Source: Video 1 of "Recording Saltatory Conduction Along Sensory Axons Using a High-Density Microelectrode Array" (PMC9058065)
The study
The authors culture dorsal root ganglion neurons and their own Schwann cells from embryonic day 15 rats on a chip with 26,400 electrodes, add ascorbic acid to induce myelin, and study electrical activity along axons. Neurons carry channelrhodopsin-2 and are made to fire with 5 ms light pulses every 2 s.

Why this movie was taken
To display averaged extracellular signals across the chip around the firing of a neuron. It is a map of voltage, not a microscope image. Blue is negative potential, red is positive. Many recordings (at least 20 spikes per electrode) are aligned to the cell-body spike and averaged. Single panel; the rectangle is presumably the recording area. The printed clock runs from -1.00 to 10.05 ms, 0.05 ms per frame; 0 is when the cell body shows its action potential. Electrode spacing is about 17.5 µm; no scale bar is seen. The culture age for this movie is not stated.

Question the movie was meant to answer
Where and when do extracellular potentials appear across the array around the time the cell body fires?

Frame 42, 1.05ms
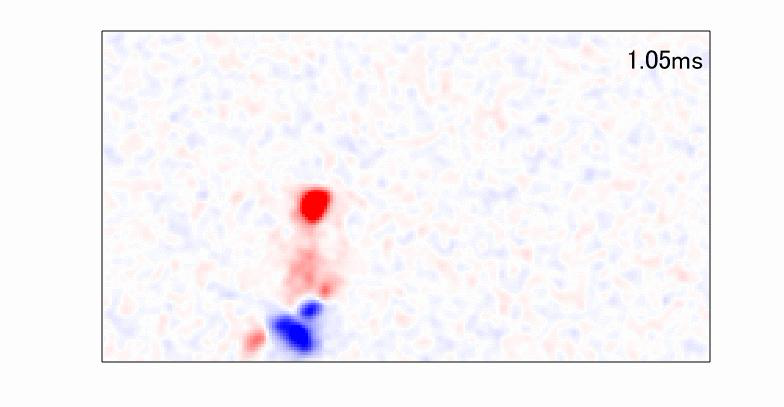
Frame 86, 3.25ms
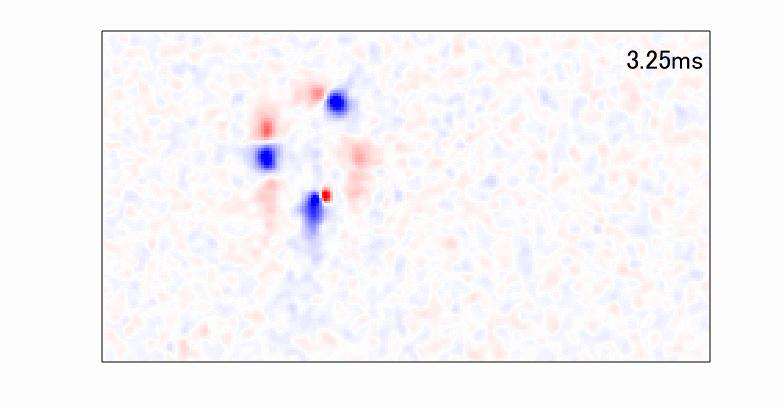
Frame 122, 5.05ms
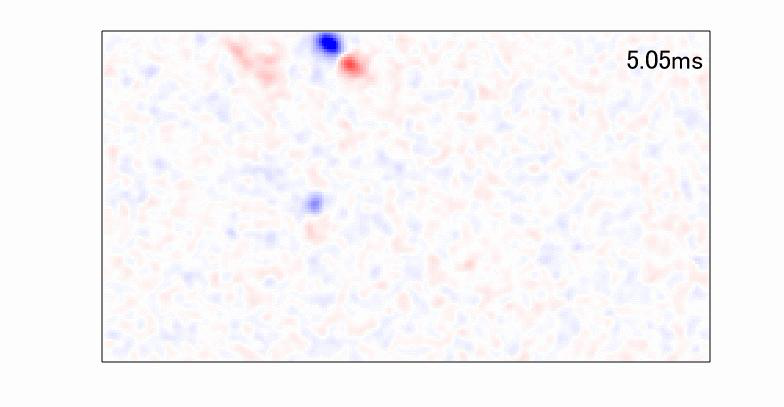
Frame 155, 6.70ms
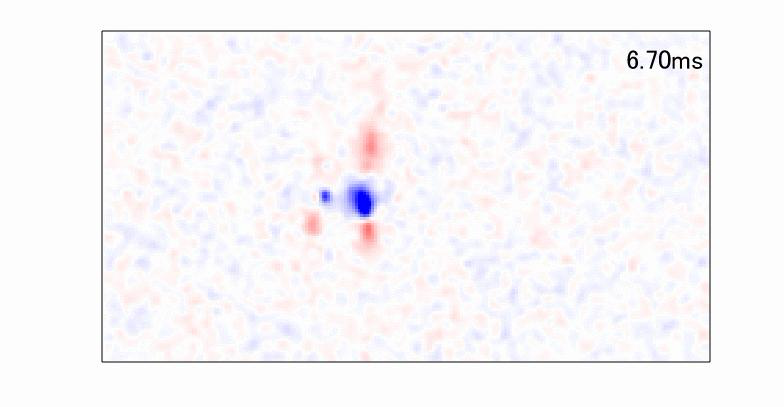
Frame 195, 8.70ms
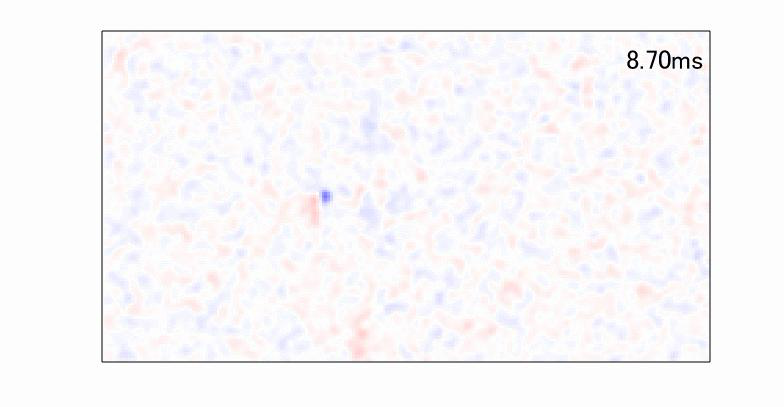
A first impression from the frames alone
Slow afterpotentials along the proximal stem seem to drift toward the soma in two successive phases. Frames: the late negativity first appears at about 1.5 ms, some 0.15 mm down the stem. Its centre then shifts to the original firing patch by about 4 ms. A positive phase appears at the same distal place near 5 ms, stretches along the stem near 7.2 ms and is centred close to the early site by about 8.7 ms. My notes said the pair does not move; on the contact sheets it seems to. The drift is roughly 0.05 m/s, more than ten times slower than the spike, so it is not a second spike. Inference: the stem axon may recover earlier than the membrane near the soma, so each zero crossing sweeps inward as a gradient of spike duration. A filter rebound acting on waveforms of differing width could look the same.

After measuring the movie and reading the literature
Slow voltage drift toward soma is probably filter ringing
In one averaged nerve cell, a weak negative and then a weak positive signal seem to creep back along the first stretch of axon; the published 100 Hz high-pass filter could produce much of this from a broad cell-body signal, but the movie alone cannot rule out a real slow voltage.

The movie cannot settle the cause: no unfiltered traces, one neuron, and a filter whose order and direction are unpublished. What follows is a best reading.

The drift is there. As this sensory neuron fires, its cell body goes negative, then positive, while the spike runs down the stem. Afterwards, over about 170 um of stem, the turn to negative comes at 1.26 ms far out and 2.10 ms at the soma, and the return to positive at 4.16 and 6.27 ms. The centre of the negativity moves inward at about 0.05 m/s, as the first reader said. The signal is well above noise. Beyond about 230 um the trend stops.

It looks less like a wave than like two standing lobes, a short one on the stem and a longer one at the soma, cross-fading. Two components carry 99.6% of the signal after 2.2 ms.

All electrodes were filtered at 100-3,000 Hz, and broad pulses passed through such a filter rebound negative and then positive. In a held-out test, fitting a source that ends by 2.5 ms to data before 4 ms and predicting the rest, a third-order filter did well in 10 of 14 places at 100 Hz, but 0 of 14 at 50 Hz and 1 of 14 at 200 Hz. It also predicted second crossings that are later at the soma, within 0.5 ms at 8 of 14 places. Axon spikes elsewhere in this neuron leave almost no tail.

Several results oppose this. A second-order filter failed the same test at all 14 places. My earlier finding that free ringing fits best at 100 Hz is weak: the optimum moves with the start time, and 34% of well-fitted random tails share it. The oscillation period differs between places, and a faint negativity precedes the spike. Width alone, in simple pulses, gave the wrong order of second crossings. I therefore put filter rebound at about 60%, down from my first estimate.

The earlier end of the stem's positive phase is probably a real difference in signal duration. Broad somatic and narrow neuritic signals are known (PMC5021702), and Fig. 2A plots such a contrast. Filter distortion that worsens with spike width is also known (PMC5373639).

The source paper shows what appears to be this neuron only as amplitude maps and, in what I read, does not mention the late signals. The other two movies cannot test them. Averages with a lower high-pass corner, from several neurons, would decide.

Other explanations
1. A real gradient of signal duration, the stem recovering before the soma. As a contributor to the first crossing (1.3 to 2.1 ms): about 60%. As the main cause of the later lobes: about 20%. For: graded first crossing; stem tails fit better when the raw source is allowed to last to 5 ms (order 2, y=226: R2 0.959 to 0.977; y=236: 0.918 to 0.955). Against: the order-3 held-out success at 100 Hz. Channel blockers untested.
2. Slow after-depolarisation or after-hyperpolarisation of the proximal membrane, passed through the same filter: about 10% as main cause. Not excluded, because a real slow potential would also be filtered. In simulation only 10% of such cases gave well-fitted tails with a best corner at 80-120 Hz, mild evidence against.
3. Slow light-driven or stimulus signal: about 7%. For: a compact site (x=324, y=196) is already at -157 at -1 ms and the soma is slightly negative before the spike. Against: the stem (y=226) is slightly positive then near zero before the spike.
4. Display clipping, noise or spatial smoothing alone: under 3%. Zero crossings are unaffected by clipping, and the negativity is more than ten times ROI noise. Smoothing may help blend the lobes.
5. A second or reflected spike: under 1%. Standing lobes, no onward travel.

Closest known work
PMC5373639 (opened at passages), nearest known: common nonlinear-phase high-pass filters distort extracellular spike shape, more for wider spikes and for higher corners. Same: proposed mechanism and width dependence. Differs: no map of soma and axon, no apparent travel.
PMC5021702 (opened at passages): cortical cultures on a high-density array; somatic signals wide, neuritic ones narrow and triphasic. Same: width contrast. Differs: no late drift.
PMC4686302 (opened at passages): model of a sensory neuron with stem axon and T-junction. Same: geometry. Differs: conduction reliability, no extracellular late lobes in the passages read.
PMC9058065: source paper, opened.
Left as new: only the appearance of an inward drift when two rebounding signals of different width overlap, seen in one neuron.

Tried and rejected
- The 100 Hz optimum of the ringing scan is kept only as weak evidence: it shifts with the start time and 34% of well-fitted random tails share it.
- Order-2 in-sample crossing match dropped: it fails on held-out time.
- Order 3 predicts second crossings, but in-sample puts the first crossing near the soma at about 1.3 ms against 2.1 ms measured, where clipped samples were left out. Some fitted raw inputs are also very large (up to about 10,800 colour units), so the inversion is poorly constrained.
- Zero-phase filters fit the stem worse (order 2, source ending 2.5 ms: 0.77 against 0.96 causal).
- First-order ringing cannot reverse twice.
- Simple hand-made pulses gave rebound and second reversal, but the shorter pulse crossed later, not earlier: against a simple width-only account.

